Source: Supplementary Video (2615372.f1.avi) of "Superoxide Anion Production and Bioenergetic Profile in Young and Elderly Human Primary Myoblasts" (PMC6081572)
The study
The authors grow primary myoblasts from thigh muscle (vastus lateralis) biopsies of healthy young (about 28 years) and elderly (about 72 years) men, and compare superoxide production, superoxide dismutase and energy metabolism in myoblasts and myotubes.

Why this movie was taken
It shows the mitochondria of living, untreated control myoblasts during a short recording. Two clips play one after the other: group A, young donor, then group B, elderly donor. Cells are loaded with MitoSOX Red, a mitochondrial superoxide indicator, shown in false-colour green; the grey image looks like transmitted light (not stated). Confocal, 40x oil objective, room temperature. The caption gives 14 frames, one every 3.5 s, about 50 s, presumably per clip; the methods give 0.1 Hz for a typical series. The file has many more frames than that, some repeated, so playback is not real time. No readable clock; the scale is not stated, and the cut-off white mark at bottom left is unexplained.

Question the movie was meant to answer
What do the labelled mitochondria do over a brief recording in myoblasts from a young and from an elderly donor?

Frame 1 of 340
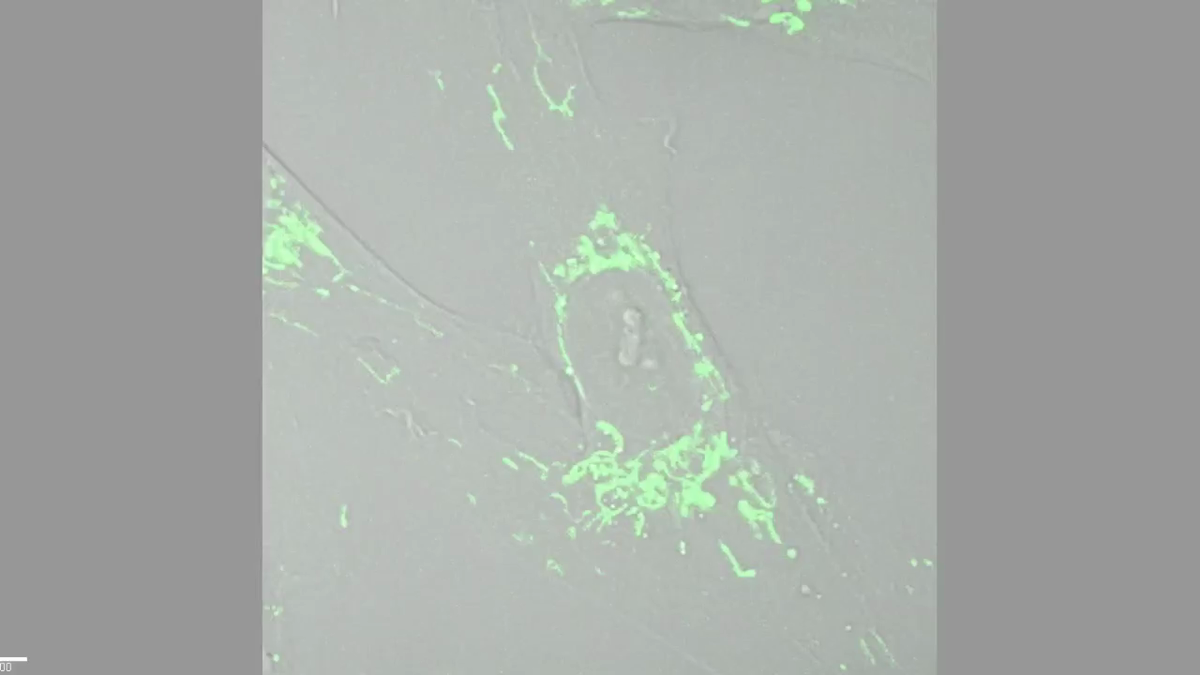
These are human myoblasts, the muscle precursor cells that divide, then fuse into myotubes. Their mitochondria pass electrons along the respiratory chain to make ATP, and a small fraction leaks to oxygen as superoxide, which superoxide dismutase normally removes. MitoSOX is a cation drawn into mitochondria by their membrane potential, where oxidation makes it fluoresce, so its signal reflects both dye uptake and oxidation. The recording, opening presumably with the young donor, asks how these organelles behave over a short time without treatment; with no readable clock, its exact length stays uncertain.

The central cell keeps most of its labelled mitochondria around an oval nucleus, whose dense central body is probably a nucleolus. They crowd at both nuclear poles, most heavily at one, where threads, curls and rings tangle together, while thinner rows line the sides. Isolated rods and branched threads lie farther out in the cytoplasm, probably along microtubules, as in other cultured cells. This mix of long and short forms fits a network balanced between fusion and fission, though one optical section can make a continuous tubule look broken. The nucleus is nearly free of signal, so the oxidised dye has largely stayed in mitochondria, which argues against widespread depolarisation. Parts of neighbouring cells show similar clusters and threads. A single frame cannot reveal motion or the rate of superoxide production.

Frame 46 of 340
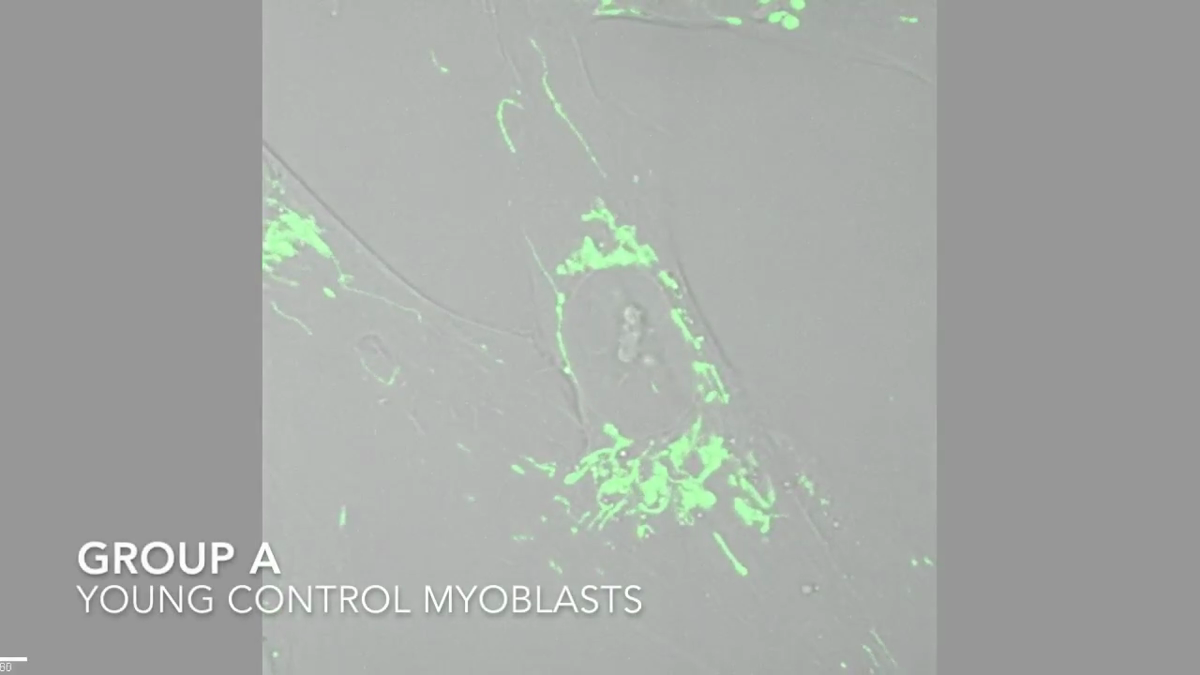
The young donor's mitochondria are remodelling while the cell itself holds still: the nucleus and cell borders stay in place, so the organelles are moving within the cytoplasm. The clearest case lies in the process beyond the sparser nuclear pole, where a branched mitochondrion sends a faint, thin tubule from its branch point toward the nucleus. The tubule lengthens until about frame 29 and then grows thicker, while the side arm shortens to a knob, leaving one long thread. An advancing tip and a shrinking arm favour real extension, perhaps with membrane from the arm feeding the thread, over a hidden tubule simply coming into focus. In other cells, KIF5B pulls such thin dynamic tubules from mitochondria along microtubules (PMC7478960); growth toward the nucleus would fit dynein as well, and no motor is labelled here.

Beside it, a rod folds over the end that points away from the nucleus and becomes a hook, and a bent rod beyond the crowded pole straightens, as expected of flexible tubules under local pulling. The crowded cluster also rearranges, its rings becoming less distinct, but overlap prevents me from telling fusion from fission. MitoSOX stays mitochondrial and the nucleus remains nearly clear, so nothing suggests widespread depolarisation. Display brightness near saturation would hide a modest rise in oxidised dye.

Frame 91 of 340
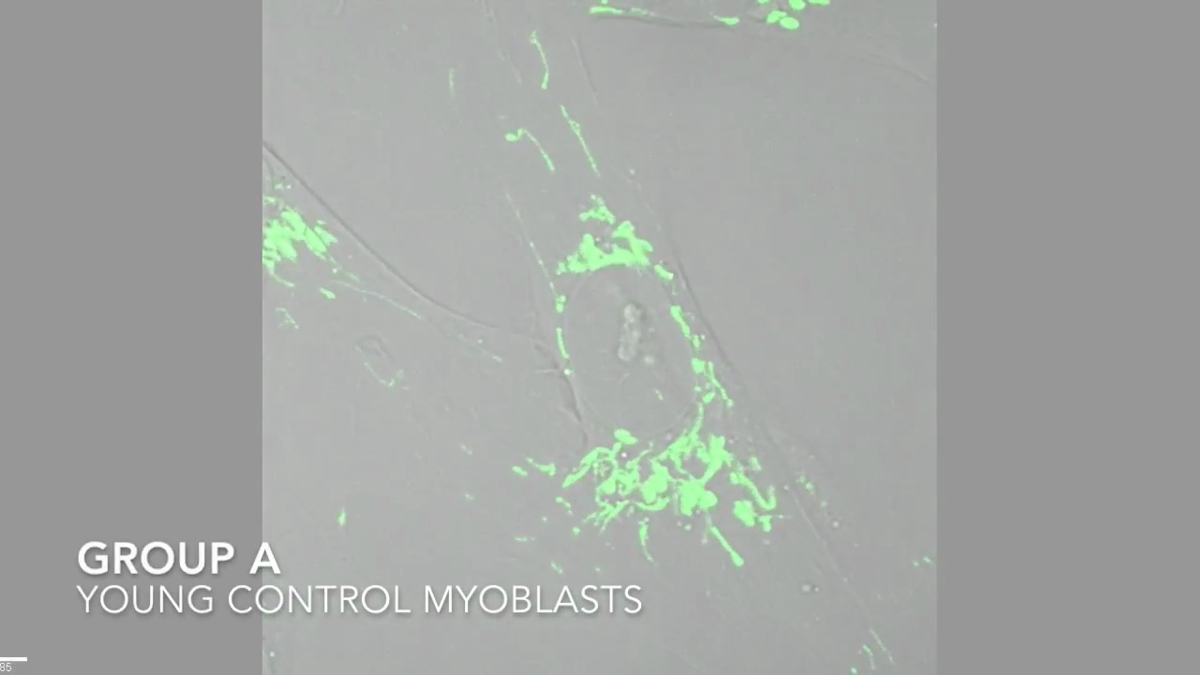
The young myoblast is now dividing or parting some mitochondria while extending others. In the process beyond the sparser pole, the long thread kinks at the knob left by its former side arm, then separates there into two pieces by about frame 62, and the facing ends move apart sideways. That offset favours real fission over one tubule simply dipping out of focus, though two overlapping mitochondria sliding apart remains possible. In other cells, Drp1 constricts such sites, often where the ER touches; neither is labelled here.

The hooked mitochondrion beside it turns itself round. Its folded-over short limb grows into a long, thin tail running toward the nucleus, while the original limb shortens and rounds up into a bulb. The end that pointed away from the nucleus therefore now leads toward it, as if a motor were hauling the tubule round its own bend.

At the crowded pole, a thin tubule gradually reaches along the nucleus toward the side row, nearly closing the gap, and another thin tail emerges from the cluster's outer edge. The isolated rod also shifts inward slightly. Contact alone does not prove fusion, which requires mixing of contents. The nucleus remains nearly clear of MitoSOX, so labelled mitochondria are still retaining the dye as they reshape.

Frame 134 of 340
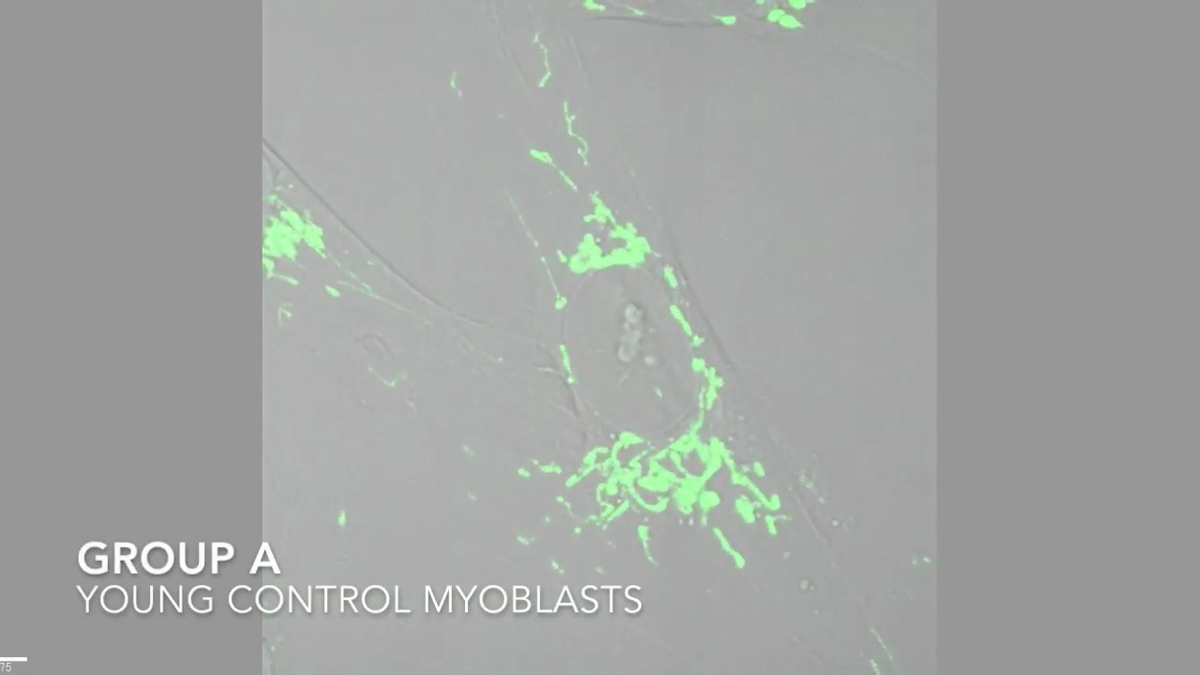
The young myoblast is now drawing some mitochondria toward the nucleus while others buckle. In the process beyond the sparser pole, the hooked mitochondrion straightens and travels almost to the polar cluster, bulbous end trailing; dynein pulling along a microtubule is a likely cause. Its neighbour, the inner piece left by the earlier split, goes from straight to wavy and curls at its nuclear end, as a flexible tubule would if it lost tension or were pushed from its ends.

Along one nuclear side, a rod shortens, slides away from the bead above it and lines up with a spot below as one continuous form. Along the other side, the tubule from the crowded cluster now appears to join the row. Both could be fusion or mere contact, since no matrix mixing is measured. MitoSOX remains mitochondrial and the nucleus nearly clear, so this remodelling still occurs without obvious dye release.

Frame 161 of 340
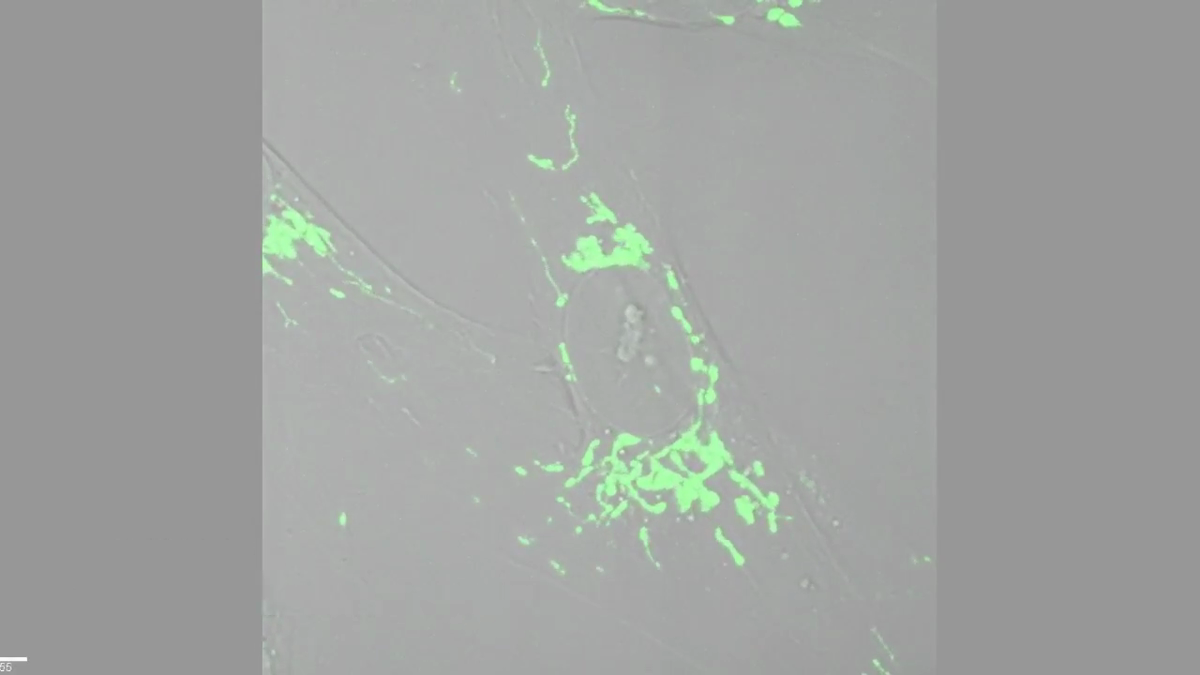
The young donor's hooked mitochondrion now appears to break in two and share itself between neighbours. Right after frame 134 the stretch between its bulb and its tail disappears. The outer part of the tail is left as a separate short rod that moves on to the polar cluster, touches it by about frame 145 and becomes one of its prongs. The bulb stays nearly in place as a compact body with a small loop inside it. The free rod keeps travelling inward while the bulb does not, which favours fission over a tubule dipping out of focus, though one optical section cannot exclude a hidden link.

At the same time, the curled nuclear end of the wavy neighbour swings across to the bulb, and by about frame 142 the two form one J-shaped outline. Tethering by mitofusins before membrane fusion would look like this, but so would touching or overlapping tubules. The bridge thins again and a narrow gap shows by about frame 157, so the movie does not establish a lasting join.

Along one nuclear side, the rod line becomes more beaded, so its apparent join may be mere contact; constriction, swelling or tilting out of focus could explain it. In the neighbouring cell, a faint thread becomes more continuous along the process, and the small branched mitochondrion opens and lengthens. MitoSOX remains confined to mitochondria.

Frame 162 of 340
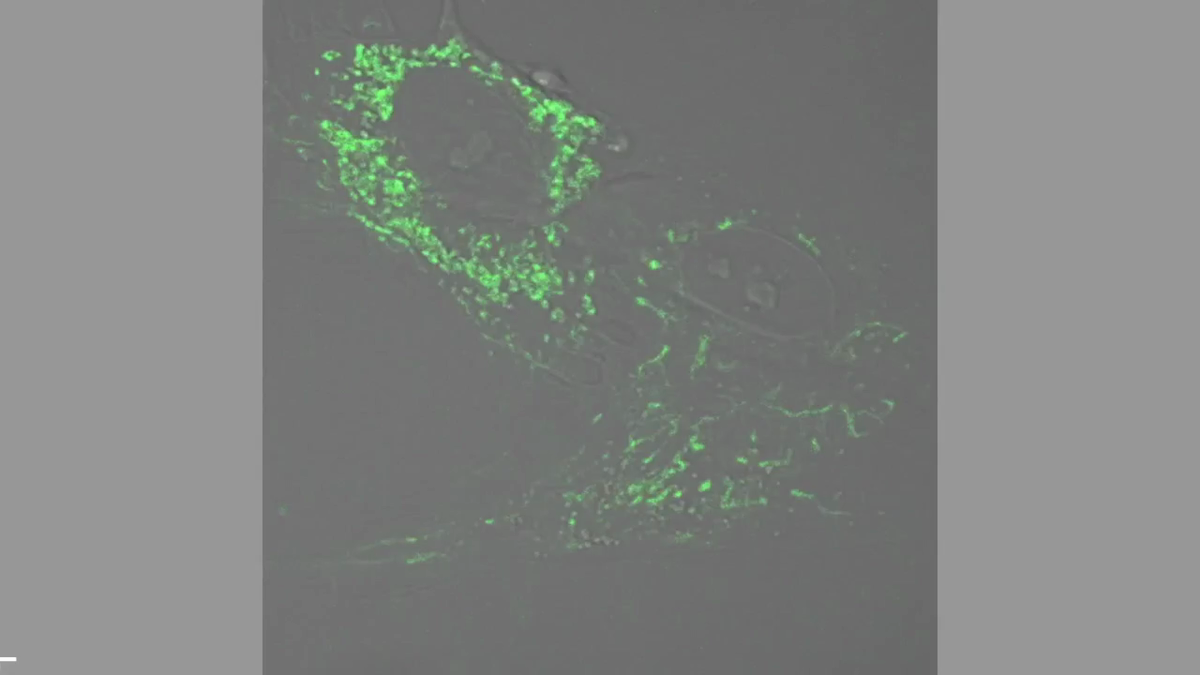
The recording now passes to different myoblasts, presumably the elderly donor's, so nothing here is a response of the earlier cell. Two neighbouring cells organise their mitochondria very differently. One packs short rods and grains into a dense, nearly complete collar around its large nucleus. The other has only a few beside its nucleus and spreads rods and branched threads through the cytoplasm to one side, with faint threads running into a long process.

The short forms in the first cell suggest fission outpacing fusion, though crowding and a thin optical section could cut tubules into apparent grains. Its MitoSOX signal is stronger than its neighbour's in the same field, which could reflect more mitochondria in focus, greater potential-driven uptake or more oxidation. Both nuclei stay nearly clear, so the dye remains mostly mitochondrial. Such contrast within one donor, and a display that differs between clips, prevent me from attributing shape or brightness to age.

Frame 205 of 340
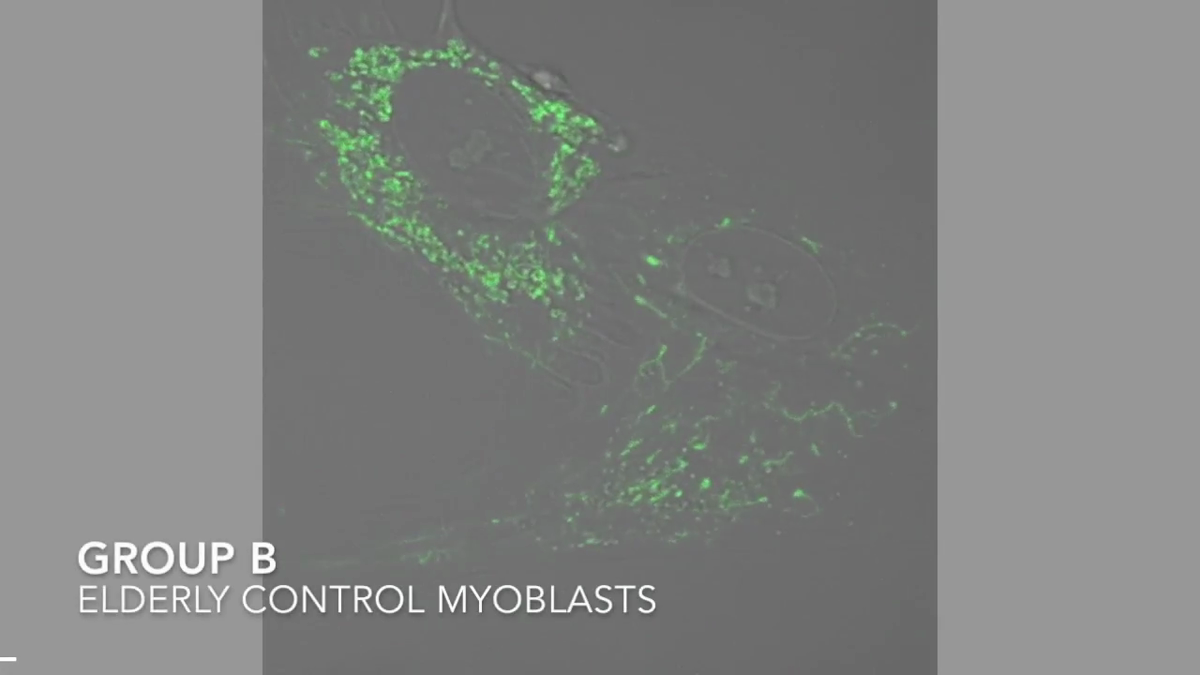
The on-screen title now confirms that these myoblasts come from the elderly donor, and their mitochondria also remodel while the nuclei and cell outlines stay put. In the sparser cell, the long wavy thread out in the cytoplasm gradually loses its faint outer branch, leaving the former tip nearly isolated. Nearer the nucleus, a stout rod draws out into a thin, curved tubule whose tip comes up to one arm of a small forked mitochondrion. Fission and motor-driven stretching could produce these changes. The threads in the long process also fade, and this cell's nuclear outline sharpens, so a slight focus shift may account for part of the apparent breakage.

In the crowded cell, the collar persists. Some of its grains have shown dim centres since the clip began, and one ring in the lower cluster becomes especially clear. Curled or swollen mitochondria could look this way, and they cannot be distinguished here.

MitoSOX dims by nearly 30% in both cells while the transmitted-light level hardly changes. Such an even loss in two very different cells fits bleaching, so it cannot be read as falling superoxide; the nuclei remain nearly clear.

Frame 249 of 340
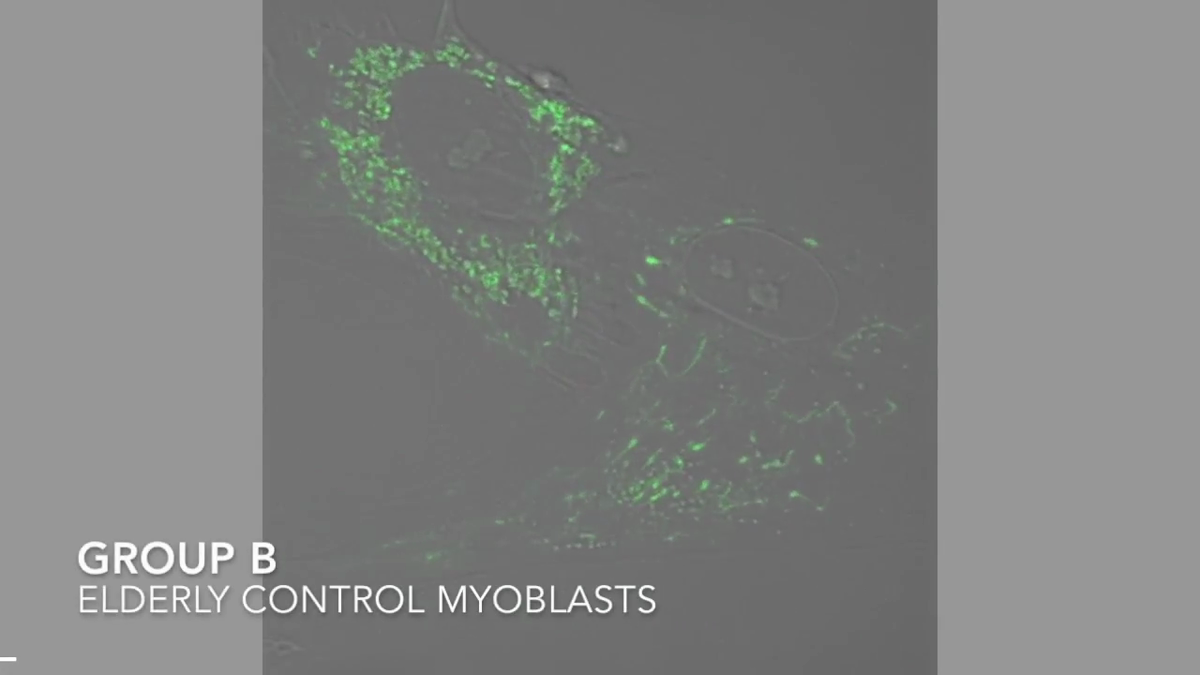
The elderly donor's mitochondria keep reshaping locally while each cell preserves its own arrangement, a perinuclear collar in one and scattered rods in the other. In the sparser cell, the forked mitochondrion near the nucleus gradually loses sight of its looped arm, while its other arm stays up against the tip of the curved tubule. Fission or retraction would explain the loss, but tilting out of focus would too, and I cannot call the contact fusion. At the far edge of the nucleus, a small forked rod shortens to a stub. The wavy thread farther out persists, but its outer limb now hangs without its earlier hooked tip. At the base of the long process, a row of refractile granules, perhaps lipid droplets or vesicles, becomes distinct, which suggests focus drift.

In the crowded cell, the clearest ring in the lower cluster is no longer seen as a closed ring, while other grains keep dim centres. At that cluster's edge, grains stay lined up in a short row, probably along a microtubule.

MitoSOX has now fallen to about half its starting level in both cells without appearing in the nuclei. Oxidised dye released from mitochondria would be expected to brighten where it binds DNA (PMC6278870), and its oxidation is not reversed when superoxide falls, so bleaching is likelier than massive dye release or a drop in superoxide.

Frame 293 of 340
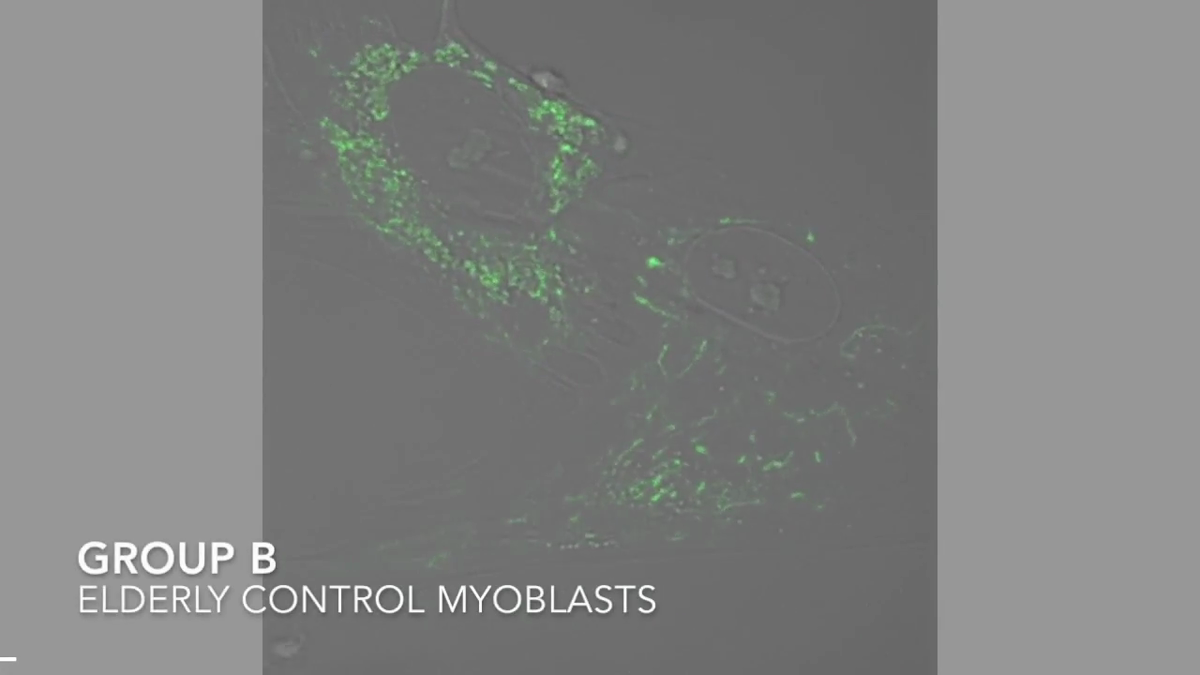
One mitochondrion in the elderly donor's sparser cell curls into a loop and then loses it. Out in the cytoplasm, a short rod lengthens into a C by about frame 260, closes into a thin ring by about frame 270, then fades from view as a ring and is a compact rod again by about frame 284. Here the ring is a curled tubule rather than a swollen grain, although part of its closing and opening could come from tilting through the focal plane.

Beside the nucleus, the forked mitochondrion becomes a simple bent thread, and the curved tubule that had touched it draws back and leaves a gap, so the contact was probably passing. At the nuclear edge, one stout rod gathers into a rounder body, and on the far side the shortened rod becomes a compact spot by about frame 260 and stays so. Retraction, or a tubule turning end-on, could explain both. Farther out, the wavy thread dims along with the cell; a gap begins to show in its inner part, and the faint outer branch is nearly gone.

The crowded cell keeps its collar, though the outer grains of its lower cluster dim. MitoSOX is now about 40% of its starting level in both cells, and both nuclei stay nearly clear, giving no sign of widespread depolarisation.

